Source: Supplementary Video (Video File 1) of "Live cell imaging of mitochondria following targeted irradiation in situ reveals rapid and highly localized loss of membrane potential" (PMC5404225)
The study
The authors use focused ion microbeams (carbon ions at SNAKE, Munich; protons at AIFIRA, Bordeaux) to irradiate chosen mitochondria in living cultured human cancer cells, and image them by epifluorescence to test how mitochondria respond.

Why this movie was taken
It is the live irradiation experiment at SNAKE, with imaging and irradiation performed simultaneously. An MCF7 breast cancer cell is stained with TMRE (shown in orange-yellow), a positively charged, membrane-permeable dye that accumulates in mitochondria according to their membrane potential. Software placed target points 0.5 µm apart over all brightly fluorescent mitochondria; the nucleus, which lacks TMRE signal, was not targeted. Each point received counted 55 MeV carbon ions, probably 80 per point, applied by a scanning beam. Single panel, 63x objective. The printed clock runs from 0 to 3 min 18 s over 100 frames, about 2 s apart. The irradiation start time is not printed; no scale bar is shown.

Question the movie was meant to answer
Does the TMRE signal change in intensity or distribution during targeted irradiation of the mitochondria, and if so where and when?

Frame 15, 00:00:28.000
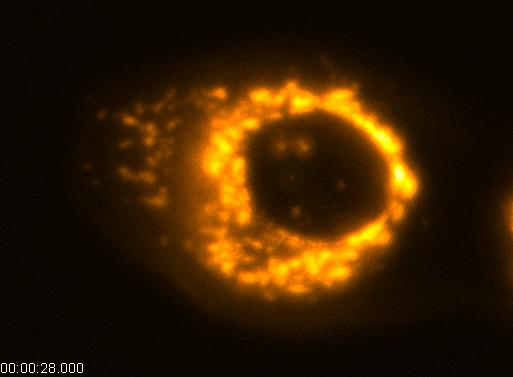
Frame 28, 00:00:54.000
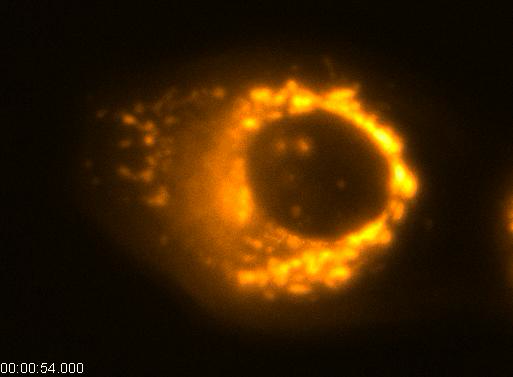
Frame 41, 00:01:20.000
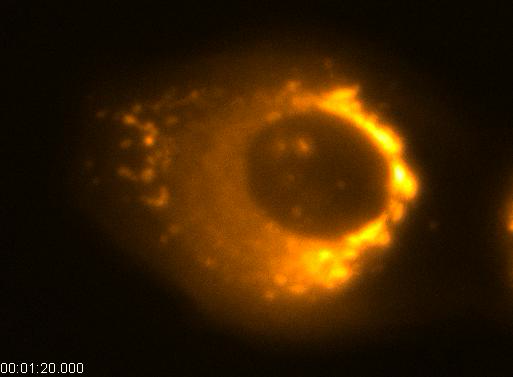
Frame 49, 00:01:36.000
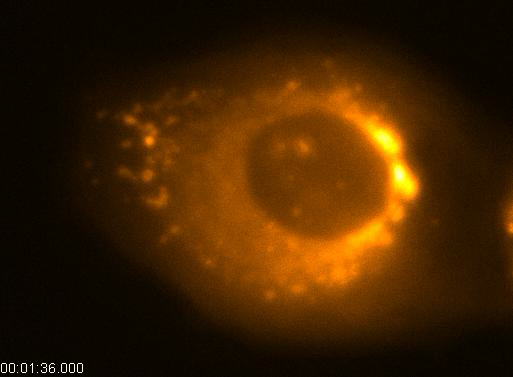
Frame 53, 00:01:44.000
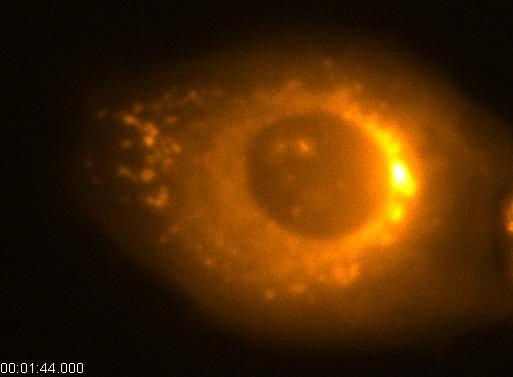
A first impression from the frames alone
Mitochondria lose TMRE group by group behind a straight front, while untouched mitochondria in the same cytoplasm stay polarised. Frames: each group dims within a few seconds. Losses above and below the nucleus stay roughly aligned, and the peripheral mitochondria and the neighbouring cell's edge remain stained. Established knowledge: TMRE retention depends on membrane potential. Inference: ion hits make the inner membrane leaky locally, and the damage does not spread through the network or cytosol within about 100 s. This suggests that the network is electrically compartmentalised in this cell.

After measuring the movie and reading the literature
Mitochondria go dark as the beam passes
In one irradiated cancer cell, mitochondria lose their voltage-dependent dye column by column as the scanning ion beam reaches them, while most of those not reached keep it, as the source paper already shows.

Three tests that the wider claim needs could not be run: hit-to-loss delay against real target times, a beam-off control, and a marker of which mitochondria are joined. What follows is one cell in one movie.

The observation is real. Of 99 bright perinuclear spots, 94 lost their TMRE contrast lastingly, 80 of them within three frames of a straight moving front. Loss time depends on horizontal position, not vertical, and the arcs above and below the nucleus lose signal within two frames of each other. Of 16 peripheral spots, 14 kept at least half their contrast once the front had passed, though only 9 kept three quarters. Bleaching and focus do not explain this: the whole field is lit and the cytosol brightens.

The front is the beam. It slows over the thick left flank and speeds up over the thin arcs; estimated target load leaves 1.3-1.6 s of timing error against 5.0 s for constant speed, at 0.08-0.10 s per point. The paper's 80 ions at 1 kHz predict 0.08 s. My target map is only a threshold, and a shift test did not discriminate, so this supports rather than proves. The first reader's start is late: a strip of the flank, and 4 of 17 peripheral spots, go between frames 1 and 2, more than two seconds of beam could cover.

The interpretation is partly right. Damage did not sweep the cell ahead of the beam: contrast is 0.98 of baseline about 8 um ahead and 0.18 just behind. Electrical separation is untested. Almost every swept mitochondrion was hit in the end, five spots failed early, contrast dips to 0.89 at 2-3 um ahead, and the paper shows a connected network collapsing together up to 18 um away. 'Stay polarised' is also too strong: peripheral contrast ends 9% lower while surrounding dye doubles, most nuclear spots persist too, and some puncta survive FCCP. How ions make the membrane fail is not addressed by the movie.

The finding is in the paper, which draws the beam line on this movie, plots four mitochondria failing in beam order and measures unirradiated mitochondria in 20 cells. Laser work reviewed in PMC2680654 had already shown mitochondria depolarising one by one, and warns that this does not reveal how they are connected. Only the speed check is new.

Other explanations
1. Spreading depolarisation or ROS wave. For: a moving front; 5 of 94 spots early; a small dip 2-3 um ahead. Against: straight front, no dependence on y, arcs in step, speed tracks target load. Likelihood 0.03 as the main cause; a local contribution within 1-2 um is not excluded.
2. Bleaching or phototoxicity from imaging light. For: continuous illumination. Against: whole field lit yet loss follows x; nucleus and cytosol brighten. No beam-off control. Likelihood 0.01.
3. Focus drift or display scaling. For: frame 1-2 jump; shift up to 2.3 px by frame 51; peripheral pattern correlation falls to 0.77; display saturates. Against: shift under 0.6 px to frame 41; spots outside the swept area persist while neighbours vanish. Likelihood 0.01 for the front.
4. Peripheral spots partly potential-independent staining. For: 3-4 of 4 nuclear spots persist; puncta remain after FCCP. Against: filament-like shapes; the paper's unirradiated control, Fig. 2. Likelihood of a partial contribution 0.3.
5. Brightening just before loss is dequenching or blur of released dye, not hyperpolarisation or uptake as the paper says. For: mean frame signal rises about 1.5-fold. Against: no raised contrast ahead of the front (0.89-0.93). Not settled.

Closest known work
PMC5404225 (opened, source) is the nearest: same movie, same conclusion, without the word compartmentalised.
PMC2680654 (passages opened, review): many distinct mitochondria in HeLa and other cells depolarise one after another under laser, read as electrically unconnected. It also notes that such asynchronous events do not show electrical relationships between organelles, which applies here. Differs: light, not ions.
PMC4178183 (passages opened): local FCCP on muscle fibres depolarises only local mitochondria, with no creeping spread. Differs: cell type, chemical.
PMC6856616 (passages opened): wave-like loss along one laser-damaged mitochondrion; some cristae stay polarised beside depolarised ones. Differs: scale, method.
PMC10627182: searched for quenching, no match.
Left as new: only the check that front speed follows estimated target load.

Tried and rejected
A y-directed or tilted front (R2 about 0 with y). Constant-speed front (5.0 s rms). Circular-shift null on cumulative targets: not discriminating (maximum 0.9980-0.9985 against observed 0.9980-0.9988). Early failure of connected mitochondria ahead of the beam: 5 of 94 spots early, and one 85 px cluster lost at frame 15 against 22; 9 of 94 were late, so this fits scatter in a crowded widefield image as well as spread. Neither claimed nor excluded. Peripheral dye gain as proof of uptake: contrast ends slightly lower.

